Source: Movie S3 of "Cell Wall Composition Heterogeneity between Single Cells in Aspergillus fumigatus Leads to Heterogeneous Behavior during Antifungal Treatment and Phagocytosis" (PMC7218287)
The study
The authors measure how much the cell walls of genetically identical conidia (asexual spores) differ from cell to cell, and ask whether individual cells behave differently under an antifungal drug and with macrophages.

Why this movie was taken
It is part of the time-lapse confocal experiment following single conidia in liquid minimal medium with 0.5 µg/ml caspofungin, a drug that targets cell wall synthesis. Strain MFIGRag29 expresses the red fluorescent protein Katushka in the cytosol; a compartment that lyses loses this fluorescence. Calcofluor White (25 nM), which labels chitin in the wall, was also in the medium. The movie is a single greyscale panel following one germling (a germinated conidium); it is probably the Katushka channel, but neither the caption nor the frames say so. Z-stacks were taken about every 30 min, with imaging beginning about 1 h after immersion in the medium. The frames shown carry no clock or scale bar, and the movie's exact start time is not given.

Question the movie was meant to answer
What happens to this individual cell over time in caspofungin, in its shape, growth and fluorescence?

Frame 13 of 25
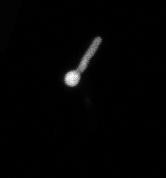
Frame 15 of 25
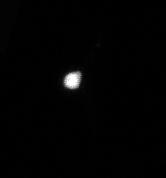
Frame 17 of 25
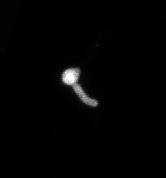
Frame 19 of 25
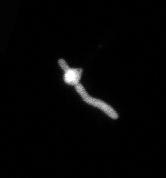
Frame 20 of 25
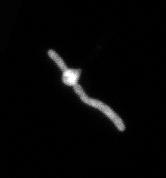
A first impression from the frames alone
Two tubes empty back to their bases while the spore keeps its cytoplasm, so the spore may act as a protected reserve. Seen: the first tube darkens between frames 13 and 14 and the second between frames 22 and 23. Each loss stops at or near the body, which stays bright and later supports more growth. The first boundary leaves a clear stub, while the second is almost flush with the body. Established: septa and Woronin bodies isolate damaged compartments, and strains lacking them cope worse with these drugs (PMC8376064, PMC5345055). Inference: a basal septum was in place each time, and the different stubs suggest it formed at different distances from the spore. The second tube was about 5.5 body diameters long and emptied completely, so no sealed distal compartment survived in it.

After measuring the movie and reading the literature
One spore stays full as two tubes burst
In this drug-treated fungal cell two germ tubes burst and emptied back to the spore while the spore stayed full and kept growing, an outcome the paper already reports and links to cross-walls, but in the sister movies three other spores ended up empty, so being the spore does not by itself give protection.

Caspofungin weakens the growing wall, and most germlings in this experiment burst and die. The cell in Movie S3 did not. Its first germ tube lost its fluorescence between frames 13 and 14 and its second between frames 22 and 23. Tube signal fell to about 2% and 3%, while the spore body lost nothing measurable. Ghosts of the tubes stay in place and neighbouring parts stay bright, so content was lost; this is not bleaching or focus. The second tube, about 5.7 body diameters long, emptied completely. The first reader's description holds.

The idea that the spore is a protected reserve does not hold in general. Over the three drug movies the spore stayed full in 4 of 7 losses and emptied in 3. Both spores in S1 emptied, one with a longer tube than this cell's first. In S2 the spore survived two losses, then emptied with its third outgrowth. These are chosen examples, so the counts are not rates. What survives seems to be whatever lies behind a barrier.

That barrier was not seen. A septum with a plugged pore is still the simplest explanation: the losses stop sharply, and new growth later starts at the first stub's tip along the emptied tube. But nothing here labels septa, and frames are 34 min apart, so a plug formed after rupture remains possible. I tested whether a dim notch at the tube base marks a septum. Retained cases gave 7-28% and emptied ones 1-11%, but unharmed control tubes gave 10-39%, so the test says nothing about septa.

The stubs differ slightly: about 3 px after the first loss, about 1 px or flush after the second. S2 shows the same order, but that is two cells, near the resolution, and neck shape could explain it.

The source paper already reports the event. Movie S3 illustrates its class that lyses and recovers by regrowing, 12.5% of cells. Its Discussion says significantly more germlings survived after forming a septum, and cites mutants lacking septa or unable to close them as lysing more. Fig. 5 shows living compartments beside emptied tubes. Later work shows that septation mutants die whole under a related drug. Another study reports no residual growth in germlings without septa, and describes a spore compartment that itself lysed and was grown back into.

What is left as new is the boundary position along successive tubes, a small and weakly measured detail. The authors' own Calcofluor channel, which stains septa, could settle it.

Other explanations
1. Emergency plug or membrane resealing at the narrow neck, without a complete septum (about 20%). For: the second boundary is nearly flush; 34 min sampling leaves time; the notch test does not show a septum. Against: S1's two spores also had necks and emptied; germlings without septa are reported to show no residual growth.
2. Retraction of cytoplasm into the spore instead of rupture (about 3%). For: body signal rises slightly after all four retained losses. Against: the rise continues an earlier trend and is far smaller than the tube content lost (total 73029 to 41006; 241379 to 161139); saturation limits this test.
3. Imaging artefact (under 2%). Against: neighbouring parts stay bright in the same frames and ghosts stay in place.
4. The stub difference reflects neck shape and not septum position (about even, undecided). The first stub is a broad collar, the second tube leaves through a narrow neck.

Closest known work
Nearest: PMC7218287 (opened), the source: same movie, same outcome class, same septum explanation. Left as new: only the boundary positions along successive tubes and the count against a privileged spore.
PMC8376064 (opened, passages): parent germlings under micafungin have unstained tips and live subapical segments; septation-kinase mutants are wholly stained or unstained. The mutant test for septa is thus already done; fixed time points, not one spore followed through repeated losses.
PMC12884456 (opened, passages): caspofungin live imaging, intrahyphal regrowth from septa, no residual growth in germlings lacking septa (stated as data not shown); also a spore-containing basal compartment that itself lysed and was grown back into.
PMC5345055 (opened, passages): Woronin bodies close septal pores after injury; lacking them raises caspofungin sensitivity.
PMC3334906 (opened, passages): echinocandin tip lysis; recovery by less damaged cells.
PMC10964416 (opened, passages): echinocandin-induced extra septation.
PMC11069582, PMC13321839: abstracts only, tip-compartment lysis.

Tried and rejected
Notch at tube base as a septum sign: rejected, since control tubes show notches of 10-39% that span the retained (7-28%) and two of the three emptied cases (1-11%). This also corrects my first draft, which said the second base had no dip: it has a weak one, 7%.
Tube length as the predictor of survival: rejected; a spore with a 78 px tube emptied, one with a 40 px tube did not.
Live distal remnant of tube 2: none in the measured region.
Body gaining the lost tube's signal: far too little, and partly saturated.
Literature searches for first-septum position and spores surviving tube lysis gave no direct match.

